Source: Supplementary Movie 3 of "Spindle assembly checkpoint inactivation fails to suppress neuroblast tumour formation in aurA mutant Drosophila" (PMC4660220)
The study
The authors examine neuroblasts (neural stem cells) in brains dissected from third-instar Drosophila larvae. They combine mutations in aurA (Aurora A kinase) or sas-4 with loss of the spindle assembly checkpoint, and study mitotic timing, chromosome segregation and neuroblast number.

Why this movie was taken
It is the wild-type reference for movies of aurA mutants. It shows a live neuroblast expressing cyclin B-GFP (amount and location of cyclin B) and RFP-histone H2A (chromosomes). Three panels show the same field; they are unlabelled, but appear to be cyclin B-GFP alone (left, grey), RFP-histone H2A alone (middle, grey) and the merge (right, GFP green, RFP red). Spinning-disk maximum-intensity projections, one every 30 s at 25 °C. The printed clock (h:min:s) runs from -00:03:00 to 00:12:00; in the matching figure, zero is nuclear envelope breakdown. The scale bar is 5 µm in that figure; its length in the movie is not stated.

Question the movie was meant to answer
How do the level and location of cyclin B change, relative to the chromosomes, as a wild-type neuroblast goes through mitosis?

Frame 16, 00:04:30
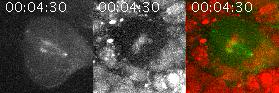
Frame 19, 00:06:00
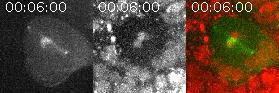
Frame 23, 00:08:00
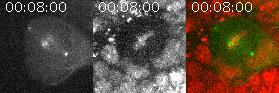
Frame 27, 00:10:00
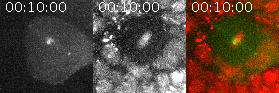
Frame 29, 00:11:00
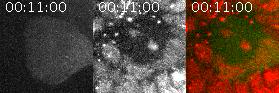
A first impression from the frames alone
Cyclin B stays on the same end of the metaphase plate for about five minutes. Frames: from 00:05:00 to 00:10:00 the bright cyclin B patch overlaps one end of the histone H2A bar, on the same side each time, while most of the other end carries little. The patch merges, spreads and splits, but its centre does not cross to the other end. Inference: a freely rolling spindle should move a one-sided pool around, so the asymmetry may be real. It could mark a subset of chromosomes or kinetochores (for example one large or late-stabilising chromosome, or a heterochromatic block) or one thick group of kinetochore fibres. Established: cyclin B1 leaves attached kinetochores in human cells, so a long-lived patch on aligned chromosomes is not simply expected. A plate tilted in depth is the main alternative.

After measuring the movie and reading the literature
Cyclin B sits off-centre on the metaphase plate
In one normal fly neural stem cell, cyclin B appears for about five minutes on the middle and lower-left part of the lined-up chromosomes and hardly at the upper-right end, probably because it marks a few kinetochores that are unevenly placed within the bar, although a small colour-channel shift is not ruled out.

A kinetochore marker, depth information and a direct check of colour alignment are all missing here, so what follows establishes a pattern and not its cause.

Before separating its chromosomes, this wild-type fly neural stem cell holds them in a bar. From 5 to 10 min after nuclear envelope breakdown, the lower-left third of the bar carried about five times more cyclin B above cytoplasm than the upper-right third, in 11 of 11 frames and at three segmentation thresholds, although histone filled both ends. The middle third was also bright. Cyclin B therefore covers the centre and one end. The displacement was present from about 2 min (17 of 17 frames). Cyclin B also occupied a narrower zone than histone in 11 of 11 frames.

The narrower zone is firmer than the one-sidedness. Sliding the green channel 2.5 pixels removes the bias, and direct alignment tests in this movie were inconclusive. Two other movies show almost no fixed offset, which makes misalignment less likely; but the one other movie with a one-sided pool is displaced in a similar image direction.

Among the three other cyclin B movies, all mutant, one repeats the bias (aurA hypomorph, 15 of 16 frames) and two have a central pool. In aurA mad2, cyclin B lies inside a chromosome rosette. In all four cells cyclin B is usually narrower than the chromatin. I infer that it marks kinetochores near the spindle core, with arms extending outwards; in frames 21-24 an arm-like projection leaves the poor end. Against this, the poor end is not always thin, and the pole-to-pole line falls between the two centroids. With few kinetochore clusters, a chance bias of this size is plausible (26-59% for four clusters in a toy model with assumed radii). A stable side needs only a stable arrangement.

A metaphase cyclin B pool is not new. Human cyclin B1 leaves attached kinetochores, but fly embryos are reported to have it at kinetochores in metaphase, and the source paper reports kinetochore-region and spindle enrichment in these neuroblasts. Fig. 4b even shows an off-centre example without comment, while the fixed wild-type metaphase in Fig. 2e looks diffuse. This cell is also slow, entering anaphase near 10:30 against at most about 9 min in Fig. 3a.

Only the off-centre position in one wild-type cell remains unreported. Selective retention on some kinetochores is possible, at about 8%. I rate the finding real in the pixels, probably ordinary, and of low interest.

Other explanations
1. GFP/RFP misalignment (optical, or movement between channels). For: 2.5 px removes the bias, and the only other biased movie is displaced in a similar image direction. Against: two movies show no fixed offset; dx differs between the two biased ones; the narrower cyclin B zone is unaffected by shift. It could turn a central pool into a one-sided one. About 13%.
2. Cyclin B retained selectively on some kinetochores, one chromosome or a heterochromatic block. For: stable side, one or two peaks. Against: not one-sided in 2 of 3 other movies; no evidence that cyclin-B-free kinetochores exist at the poor end. About 8%.
3. Plate tilt or depth. For: projections. Against: tilt alone foreshortens both channels alike; it needs depth-dependent loss of GFP but not RFP. About 9%.
4. One thick fibre bundle. For: fibre to the lower-right pole, frames 12-20. Against: it fades from frame 21 while plate spots remain. About 5%.
The first reader's freely rolling spindle premise cannot be tested: roll is not visible in this projection.

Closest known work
Nearest: PMC4660220 (source, opened): same cell; kinetochore-region and spindle enrichment reported. Left over: only the off-centre position along the plate in this one cell.
- PMC6261614 (opened at passages): fly embryos, cyclin B-GFP enriched at kinetochores and centrosomes in metaphase. Same pool; no asymmetry in the passages read.
- PMC6706241 (opened at passages): fly S2 cells, cyclin B1-GFP in cytoplasm, spindle, kinetochores, centrosomes; cites Huang & Raff 1999, which I did not open.
- PMC4058087 (opened at passages): larval neuroblasts with GFP-cyclin B and RFP-Rod; measures decay, not plate position, in the passages read.
- PMC6446853 (opened at passages): human cyclin B1 is lost from kinetochores on attachment; differs from the fly embryo report.
- PMC7298293 (search abstract only): human cyclin B1 at the kinetochore corona.

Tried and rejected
- Channel alignment: cross-movie comparison, nuclear phase, shift test and mutual information. Misalignment made less likely, not excluded; my first draft rated it too low (3%).
- Pole-to-pole line: inconclusive.
- Threshold dependence: none in this movie, 11/11 at 0.35, 0.45 and 0.55.
- In the aurA hypomorph the plate axis is unstable (angles 72-156 degrees, short plate), so the shift test there is not a clean one.
- GFP-Mad2 movie as kinetochore map: spots too faint; my crop also cut the plate.
- Literature searches for one-sided cyclin B or chromosome order in neuroblast plates: no direct match; open-access titles and abstracts only.

